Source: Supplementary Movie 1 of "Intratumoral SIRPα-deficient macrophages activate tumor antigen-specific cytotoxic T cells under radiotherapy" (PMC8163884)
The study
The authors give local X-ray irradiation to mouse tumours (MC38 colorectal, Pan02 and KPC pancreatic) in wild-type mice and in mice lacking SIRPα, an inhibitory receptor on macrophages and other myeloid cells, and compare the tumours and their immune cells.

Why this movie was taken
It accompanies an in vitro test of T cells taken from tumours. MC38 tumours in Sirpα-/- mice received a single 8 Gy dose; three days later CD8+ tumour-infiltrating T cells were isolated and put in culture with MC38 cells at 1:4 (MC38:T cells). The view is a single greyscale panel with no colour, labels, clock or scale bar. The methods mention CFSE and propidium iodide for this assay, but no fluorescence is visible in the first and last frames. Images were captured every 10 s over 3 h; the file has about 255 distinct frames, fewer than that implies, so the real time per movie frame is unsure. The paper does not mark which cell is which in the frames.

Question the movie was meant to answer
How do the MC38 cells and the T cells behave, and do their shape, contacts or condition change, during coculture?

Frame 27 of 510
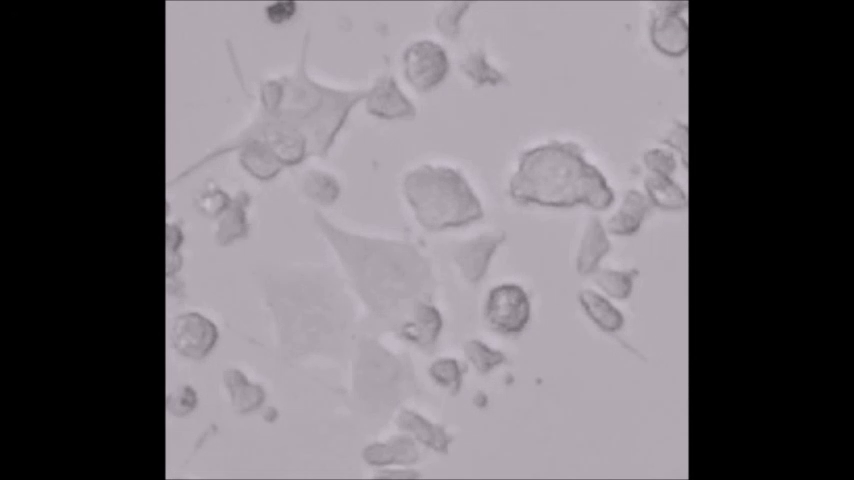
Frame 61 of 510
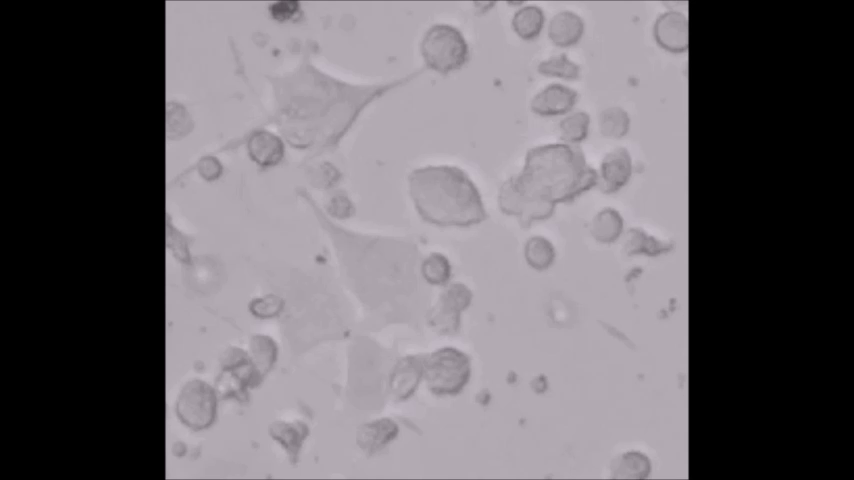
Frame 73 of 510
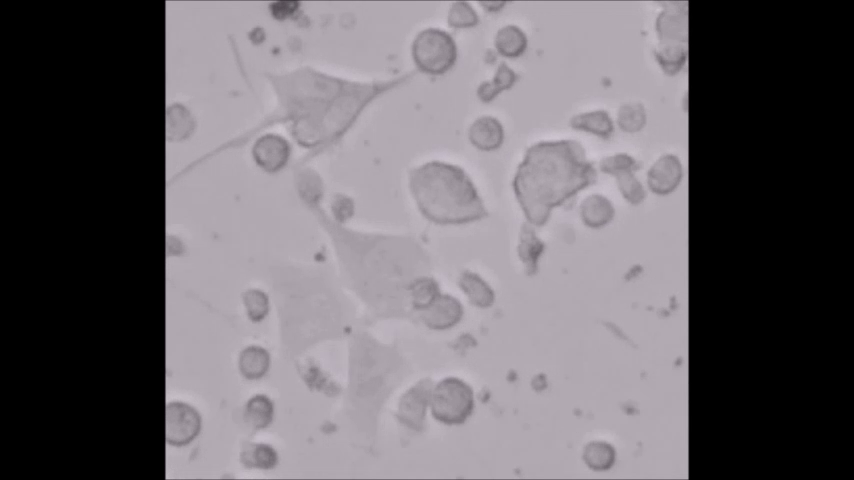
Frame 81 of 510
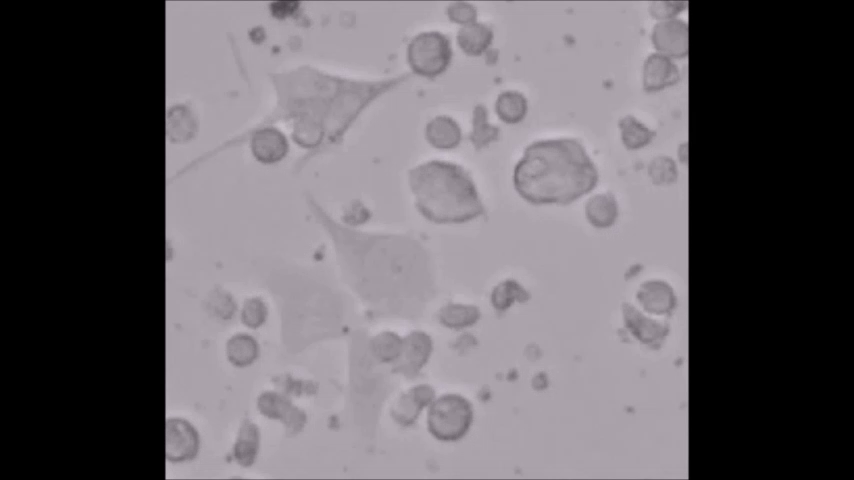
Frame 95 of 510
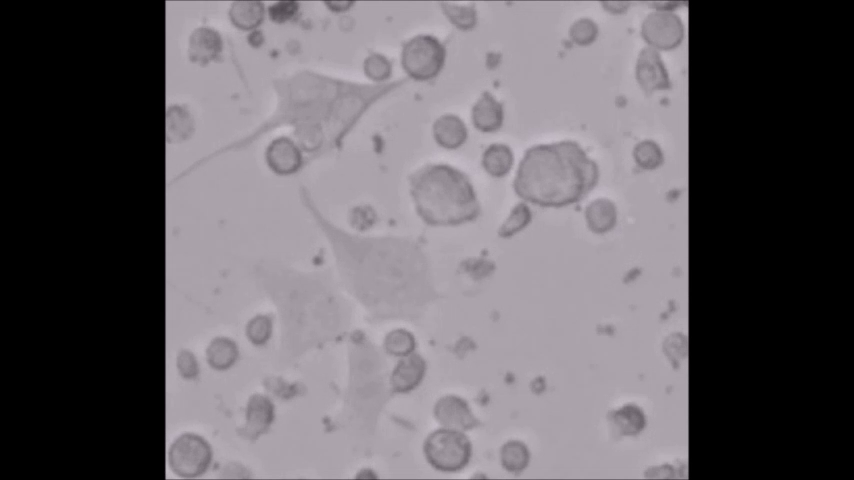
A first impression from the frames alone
A T-cell-like partner may lie under or partly inside the upper cell, then emerge and survive the cell's collapse. Seen: from about 44 to 105 the partner is a low-contrast round outline within the tumour cell margin, while a similar-sized companion just outside has a dark rim. It gains contrast and protrudes from 117 to 151, moves back over the body from 160 to 262 and turns coarse. A body of similar size and texture leaves the collapsed cell at about 349-399 with an intact rim. The notes call it flattened, but a rim outline that stays circular while losing contrast also fits a cell enclosed by, or wedged beneath, the tumour cell. Known: lymphocytes can enter tumour cells alive and leave again (emperipolesis), and cell-in-cell states occur in tumours. Inference: the long contact could be partial invasion and re-emergence rather than a simple surface synapse. Identity through the collapse is probable, not certain.

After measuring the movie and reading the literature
T cell overlaps tumour cell, outlasts its collapse
In one case, a probable killer T cell stayed pressed against and overlapping a tumour cell for much of the movie and probably came away whole after that cell collapsed, but this label-free film cannot show whether it was ever inside.

The film is one focal plane without labels, so whether the partner was above, below or inside the tumour cell cannot be tested, and its identity is not continuous through collapse. What follows concerns one cell on one tumour cell.

A round cell, probably a CD8 T cell, reaches the lower edge of the upper tumour cell from outside at about frames 10-18, followed by a second. The second becomes dark-rimmed from about frame 45. The first stays faint, with dark depth 13-14 at frames 44-105 against about 22 for its neighbour and a median of about 25 for other objects. The faintness is local, not a focus change.

The first reader's round outline needs correcting. In 5 of 5 usable fits from frames 60 to 135 the lower, outward rim is darker than the tumour-facing rim, though frame 81 barely so and the neighbour has a milder imbalance. This suits a cell flattened against, wedged beneath or half covered by the tumour edge. From about frame 160 it rounds up with a complete haloed outline and moves to the left of the body, and a pale crescent seems by eye to lie outside the tumour margin.

Some measurements oppose a simple edge overlap. At frames 183-225 the weakest rim is on the crescent side, and the fitted radius grows from about 14-16 to 18 px while the neighbour stays near 15. A cell in a vacuole could do this. I lowered my estimate accordingly.

The tumour cell blebs at frames 254-272. After a gap in tracking, a sphere slides out and separates with radius 17-19 px and a dark rim, while pale blebs fade to ghosts by 448-476. It is probably the same cell, intact; that it is alive is inferred.

Overlap recurs in 1 of 2 other movies, in one cell, and intact emergence in none. In Movie 3 a lymphocyte across a KPC cell's edge shows a similar two-tone look, then turns ragged before its target dies. In Movie 2 a flattened cell at a target's flank crawls away as the target collapses.

In the text searches and Figs. 4 and 6 the paper reports killing but no overlap, entry or exit. Killer cells entering tumour cells are known: CD8 T cells can enter and mostly die, though incompletely enclosed killers can kill the target, and NK cells can kill from inside and mostly survive. Long contacts without entry are also normal.

Verdict: edge overlap without enclosure about 70%, entry about 22%. This is one more possible example of known behaviour, and deciding needs membrane labels and z-stacks.

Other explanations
(1) Partial or complete entry (cell-in-cell) with exit, about 22% (complete enclosure about 8%). For: long faintness, radius increase, weak rim on the crescent side, crescent like a vacuole. Against: outward rim present at 60-135, crescent apparently beyond the margin, and similar crescents in the post-collapse cluster of Movie 2.
(2) Outline is a tumour nucleus, vacuole or lobe, about 3%. Against: A arrives from outside and two pale nucleus-like areas are visible separately.
(3) Focus or generic flattening alone, about 5%. Against: B and other cells stay dark in the same frames. A's own flattening remains part of the best explanation.
Separate question: the body leaving at 290-350 is a tumour bleb, about 20-25%. For: pale spheres form at collapse and tracking breaks at 272-290. Against: steady radius 17-19 and dark rim, while pale blebs become ghosts by 448-476.

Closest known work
Nearest opened: PMC3824662: killer cells including CD8+ T cells enter MCF7 cells and mostly die there; incompletely enclosed ones release granzyme B into the target and kill it; cites intact release of internalised cells. Same: effector possibly partly enclosed, target dies. Differs: NK92 and human cells, proven enclosure.
PMC9016064 (opened): NK92MI cells inside liver tumour cells; most outer cells die, under 13% of inner cells die in 24 h. Same: effector outlasts target. Differs: NK line, proven enclosure.
PMC8410835 (opened): CTL kill solid tumour cells by accumulated contacts lasting up to hours; explains a long contact without entry.
PMC9489212 (opened): CD8 T cells induce tumour-in-tumour structures; the inner cells are tumour cells.
PMC5810271 (abstract only): T cells crawl beneath endothelial cells.
Left as new: only one unlabelled example with tumour-derived mouse T cells and MC38; no new mechanism.

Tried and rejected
First free-cell segmentation found no cells; the second picker worked but includes debris. Circle fits failed on partial rims before about 150 and at 281-290, and at 42 and 147. The fraction of A outside the tumour margin was not measured, because the edge under A cannot be drawn objectively; straddling is by eye. Reading the crescent as proof of a vacuole was dropped because crescents also occur in bleb clusters. Reading rim asymmetry as proof of overlap was also dropped, because it reverses at 183-225 and appears weakly in B.

